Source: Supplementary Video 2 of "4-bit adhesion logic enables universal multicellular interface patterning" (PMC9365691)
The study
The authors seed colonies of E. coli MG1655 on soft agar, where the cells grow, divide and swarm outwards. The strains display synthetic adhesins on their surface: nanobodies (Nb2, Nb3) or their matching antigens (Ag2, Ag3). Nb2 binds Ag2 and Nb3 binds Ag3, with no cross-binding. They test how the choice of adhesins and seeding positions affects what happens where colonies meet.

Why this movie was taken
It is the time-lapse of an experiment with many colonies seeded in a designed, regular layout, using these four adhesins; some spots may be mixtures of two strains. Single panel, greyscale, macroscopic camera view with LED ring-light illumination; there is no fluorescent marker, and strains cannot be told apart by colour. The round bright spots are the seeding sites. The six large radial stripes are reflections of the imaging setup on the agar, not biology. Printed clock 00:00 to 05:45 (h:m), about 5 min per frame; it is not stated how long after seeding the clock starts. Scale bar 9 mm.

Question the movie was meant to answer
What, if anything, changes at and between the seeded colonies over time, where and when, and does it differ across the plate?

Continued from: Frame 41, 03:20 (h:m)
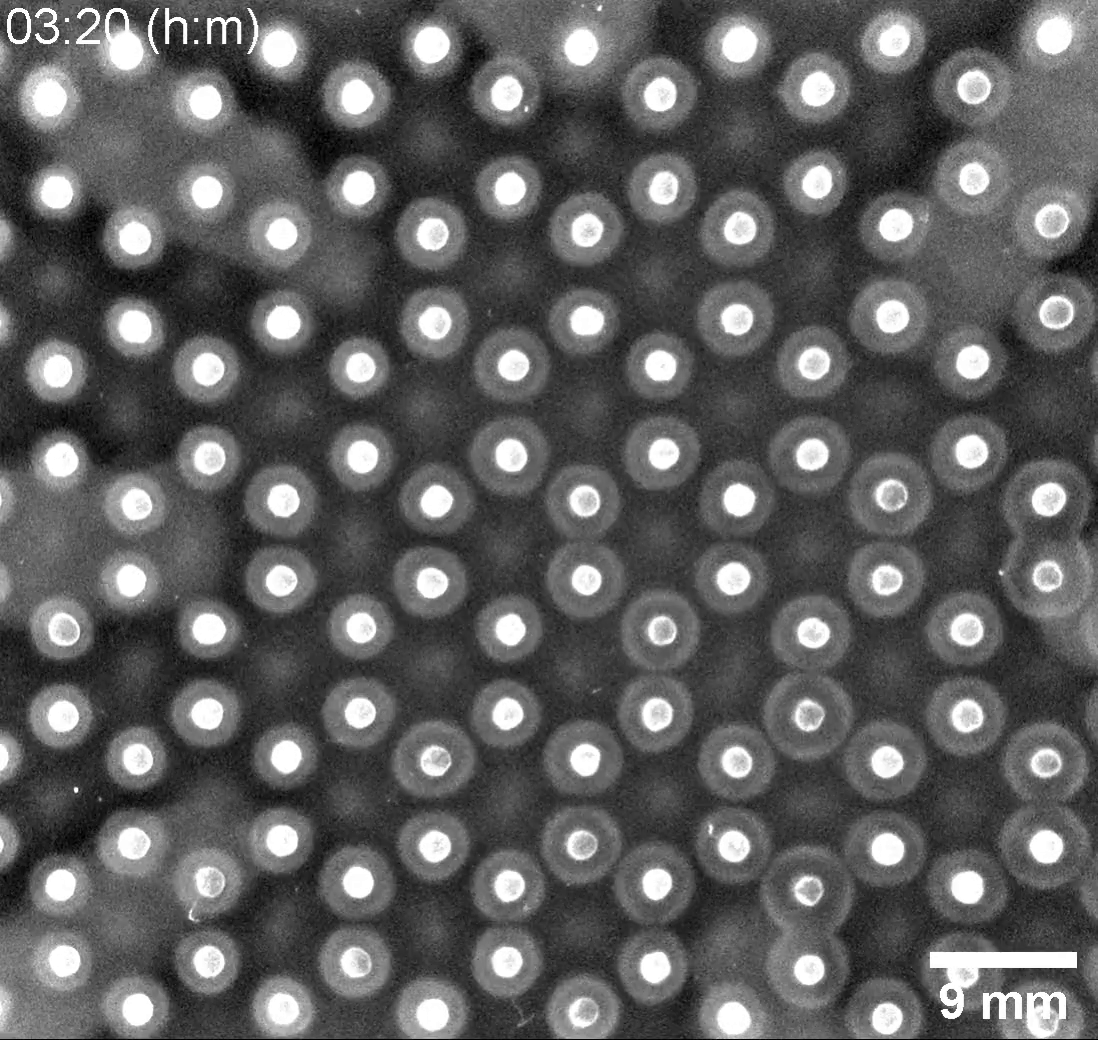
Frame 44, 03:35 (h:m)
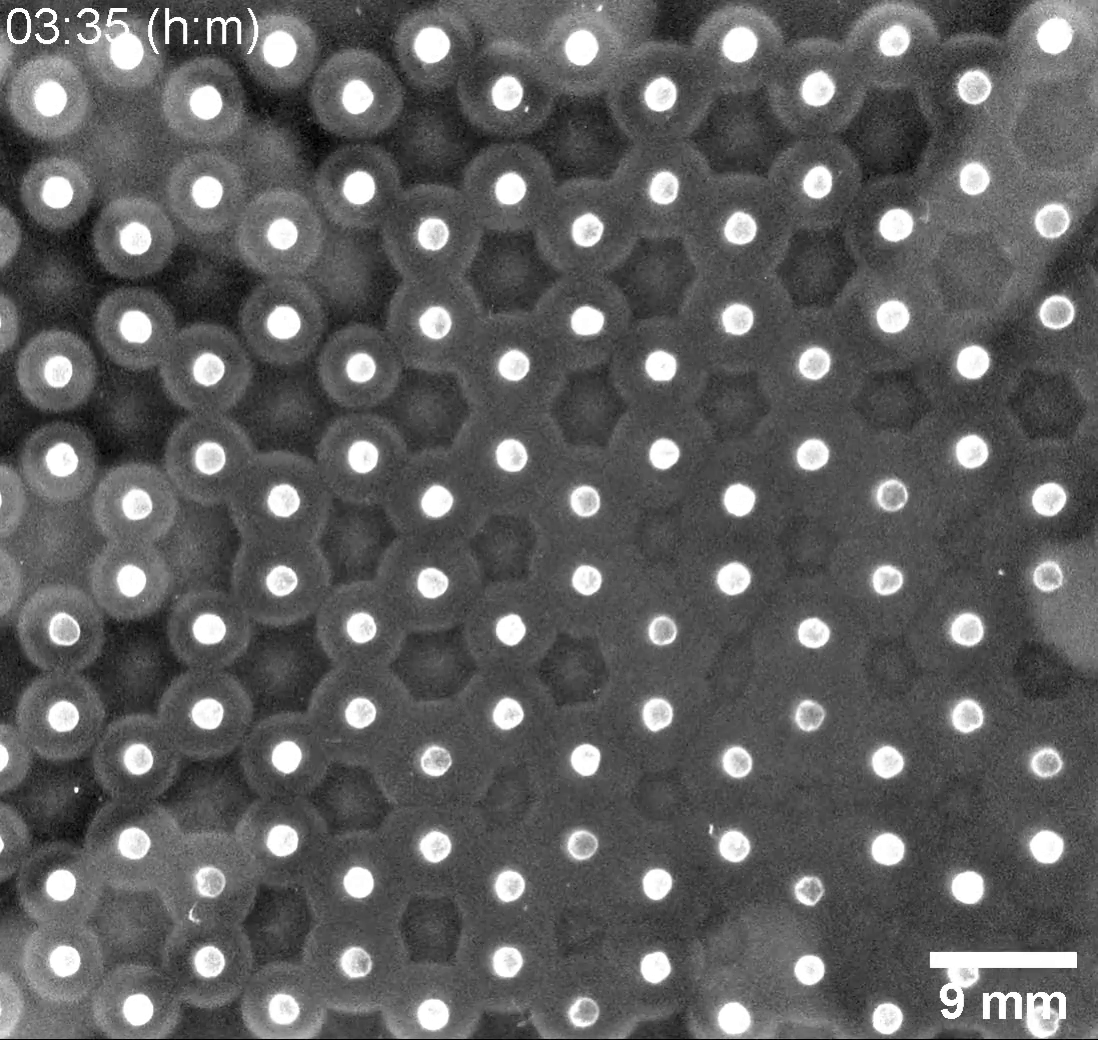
The dense swarm is now joining into one continuous layer, and it does so in a wave from the lower right toward the upper left. Neighbouring discs touch, their contact necks widen, and the joined fronts enclose dark islands at the honeycomb centres. These islands shrink and have nearly vanished at the lower right, while upper-left colonies remain mostly separate discs. The dense wave thus crosses ground that the first, fainter band crossed about 40 minutes earlier.

Fronts accelerate in the advanced region, covering the last 2 to 2.5 mm in about 15 minutes (roughly 0.15 mm/min), against about 0.04 mm/min at the left, where discs have yet to merge. The speeding-up accompanies merging, so it may come from several fronts converging on ground already seeded by the first band; a wetter film or more flagellated cells could also contribute. Division alone is too slow. Several right-hand spots become smaller or hollow, consistent with cell export.

Nb and Ag cells from different colonies can now meet in bulk, yet merged discs show no persistent seam. Binding may be absent at these contacts, or not yet strong enough to scatter visibly.

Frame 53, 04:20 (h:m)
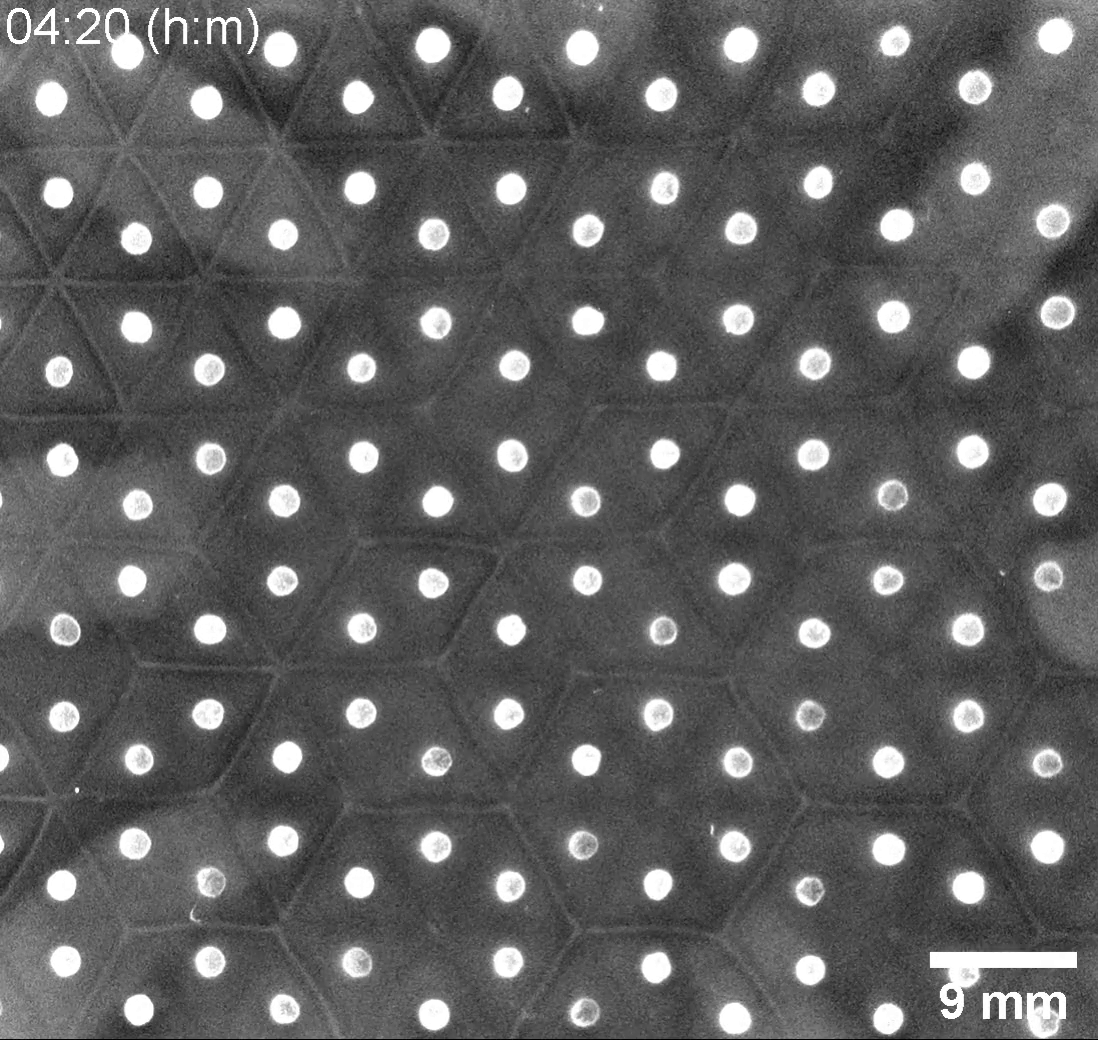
The populations now build adhesive boundaries inside a merged swarm. The closure wave reaches the upper left, where separate discs fuse within about 15 minutes and the last islands disappear by 04:00. Thin bright seams then emerge midway between many colonies, faint at 04:00 and clearer through 04:20, some 20 minutes or more after the dense fronts met. Probably swimming Nb and matching Ag cells crosslink where they meet and drop out of motion, so the seam thickens as more arrive. In this study's fluorescence movie of an Nb2–Ag2 contact, clusters containing both strains do grow at the interface.

The bright line, not the darker band around it, is the mark of binding. Contacts without a seam have a similar shallow dark band at this time, and in the companion recording of two non-complementary Ag2 colonies a broad dark band forms with no bright line. Such bands may reflect meeting fronts that slow or exhaust their nutrients.

The seams are selective. At the upper left they isolate nearly every colony in a triangle; farther down they skip some contacts, enclosing two colonies in a rhombus or six in a hexagon. Contacts without seams have also merged, so collision alone is a poor explanation; those neighbours probably carry the same or non-matching adhesins. Seams toward the upper right are still faint. The delay explains why merged discs first looked seamless.

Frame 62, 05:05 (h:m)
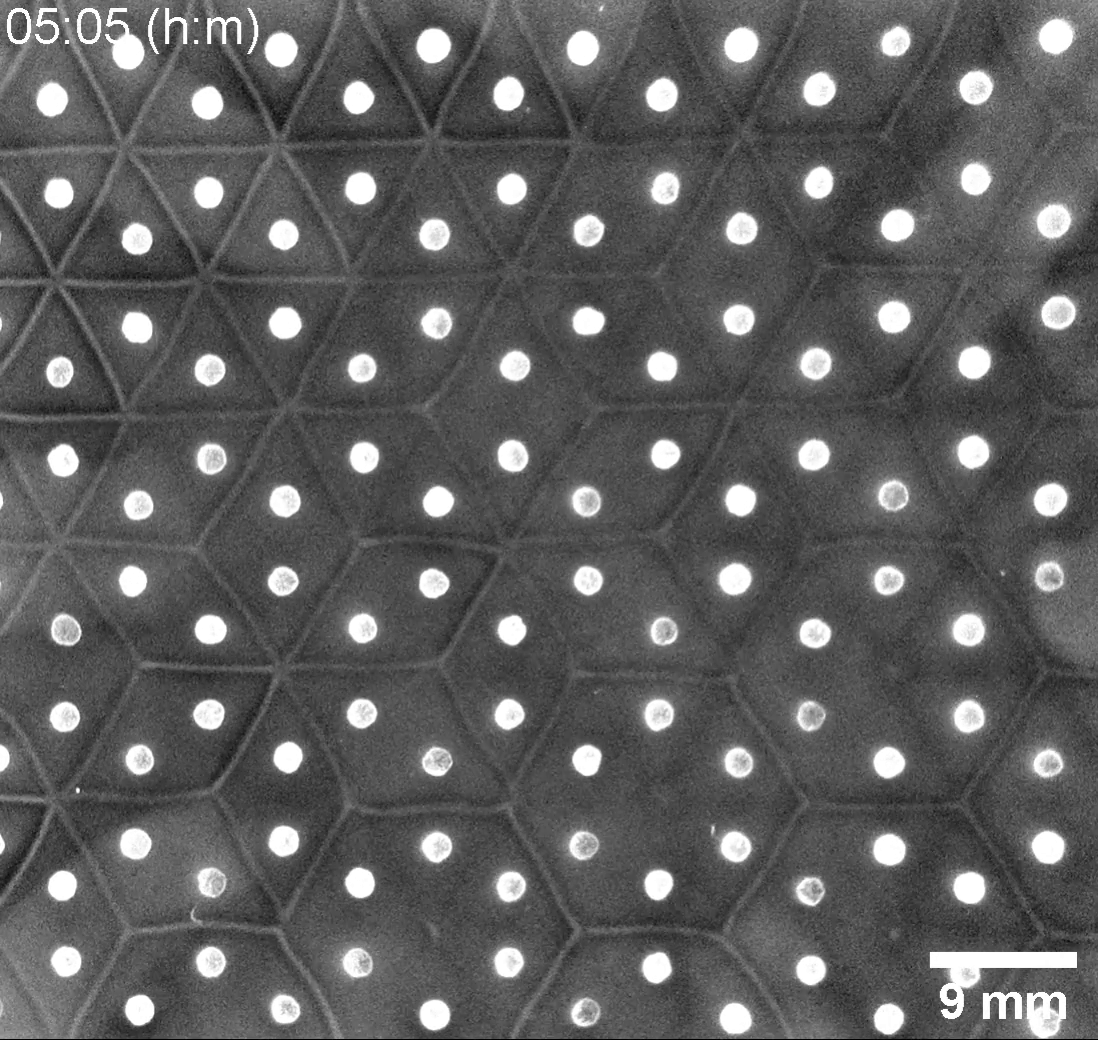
The crosslinked boundaries are maturing and the plate's pattern of walls is filling in. Seams roughly double in contrast over these 45 minutes without visibly moving. Dark bands beside them persist or deepen, whereas the dark bands at contacts without seams begin to fade. Probably matching Nb and Ag cells keep arriving and sticking, so each wall gains cells and limits remixing, while seamless neighbours even out; crossing cells cannot be tracked. The founding spots barely change, so the visible change is now mainly at the interfaces.

Seams that were faint or undetected, notably toward the upper right, become clear from about 04:35 onward. They approach their strength on nearly the same schedule as the bright ones, so they look weaker more than much slower, as if fewer cells were captured there. The enclosed territories now grade from single-colony triangles, through two-colony rhombi, to six-colony hexagons.

Many corners join three seams. A single Nb–Ag pair makes only two complementary classes, so it cannot seal all three sides. If every seam is adhesive, both orthogonal pairs must act here, with some spots probably mixing two strains.

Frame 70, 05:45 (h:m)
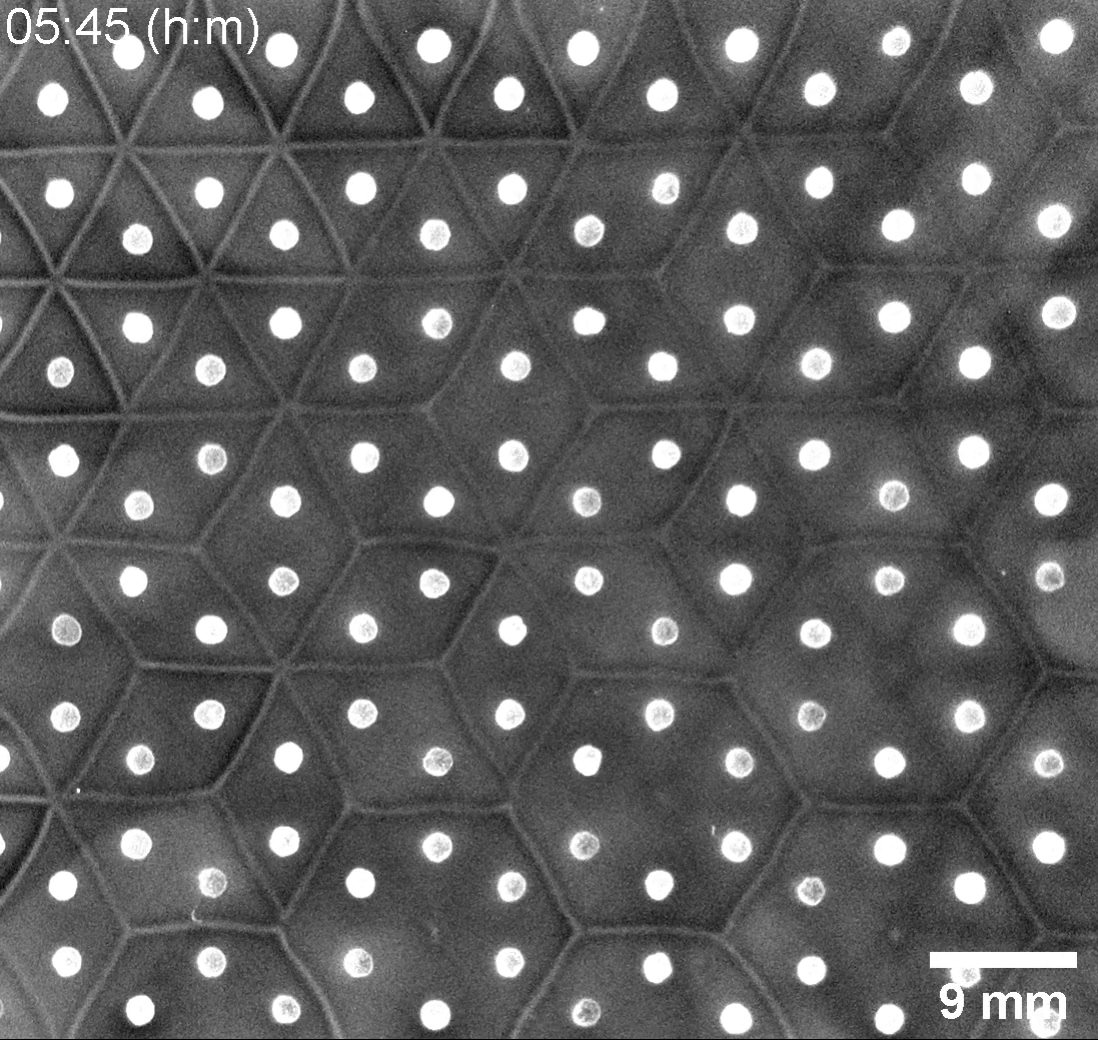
The crosslinked walls have reached a near-steady layout. The seams stay put for 40 minutes and gain only about 15% in contrast, with the largest gains among the already bright seams at the upper left and little or none in the faint ones toward the upper right. Fronts here moved about 0.1 mm/min, so free swarming could have crossed most of a territory in this time. Fixed walls therefore suggest that bound cells stay bound, or that motility is waning. The dark flanks beside the seams no longer deepen appreciably, so capture has probably slowed.

The design now reads as triangles grading through rhombi to hexagons, with no lasting seams inside multi-colony territories, presumably because those neighbours do not bind. This study's simulation of the same layout draws seams at virtually the same contacts. It starts one class of spots at doubled cell density, probably two-strain mixtures. Seams beside the corresponding spots here are only about half as bright as the others, even allowing for plate position. Probably only part of a mixture can bind each neighbour, so that wall captures fewer cells.

Where six triangles meet, one alternating Nb–Ag pair is enough. Three-way corners need both pairs, for example Nb2 alone, Ag2+Nb3 and Ag2+Ag3. In principle, two-strain mixtures give four mutually adhesive classes, enough to separate regions in any flat map.

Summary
Founding spots of E. coli grow dense, release motile cells, merge, and then build walls that divide the lawn into compartments. From 00:00 to about 02:00 the cells stay in place and the spots brighten, consistent with growth. Halos appear by 02:25. A faint travelling band then leaves the spots at 0.1 to 0.15 mm/min and converges on the honeycomb centres between about 02:40 and 03:00, leaving darker agar behind it. Denser discs follow at 0.03 to 0.15 mm/min, too fast for division alone, and join in a wave from lower right to upper left between about 03:20 and 04:00. Narrow bright seams then emerge at selected midlines, faint at 04:00, widespread by 04:20, strengthening in place and nearly steady by 05:45. Broad dark bands form at contacts with and without seams, so the bright line is the mark of binding. The likely mechanism is that swimming Nb cells bind matching Ag cells from the opposing swarm, crosslink and stop; non-matching neighbours presumably keep mixing. Territories grade from triangles through rhombi to six-colony hexagons, showing local, selective binding scaled up into a designed tiling.

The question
The movie clearly answers what changes, where and when. Colonies swarm and merge, then stationary seams form midway between only some neighbours. Compare 03:00 (no seams), 03:35 (dense contact, still none), 04:20 (seams) and 05:45 (finished pattern). It does differ across the plate: single-colony triangles at the upper left, rhombi between, hexagons toward the lower right, and fainter seams toward the upper right. That Nb–Ag binding causes the seams is answered only partly by this movie, in which strains are unlabelled, the seeding map is not shown and no adhesin-free plate is included. Seamless contacts inside hexagons argue against collision alone. Companion recordings help: Nb2 and Ag2 colonies form a bright line, while two Ag2 colonies leave only a broad dark band, and the study's simulation of this layout places seams at virtually the same contacts.

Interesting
1. The colonies spread in two waves, a faint travelling band and then a dense front. This study's supplement attributes multiple waves to cells specialising on different nutrients, and bands that follow self-made nutrient gradients are known in E. coli (PMC8536744). I am confident of two waves, unsure which nutrients drive them. Test with non-chemotactic mutants, and by changing single nutrients in the agar.

2. Swarming is earliest on the right, especially toward the lower right where hexagons later form. Disc size follows plate position, with no clear effect of the probable mixed spots, so moisture or warmth is a good guess; strain composition changes along the same axis and is not excluded. Test by rotating the layout on the plate and seeding one strain everywhere.

3. Seams lag dense contact and differ in strength. Those beside the probable two-strain spots are about half as bright as the rest, as expected if only part of each mixture can bind a given neighbour. Seams also weaken toward the right, where uneven lighting or cell supply may contribute. I am confident of the difference, moderately sure of dilution. Different Nb–Ag affinities remain possible. Test by varying mixing ratios with labelled strains, and by adding soluble antigen to block binding.

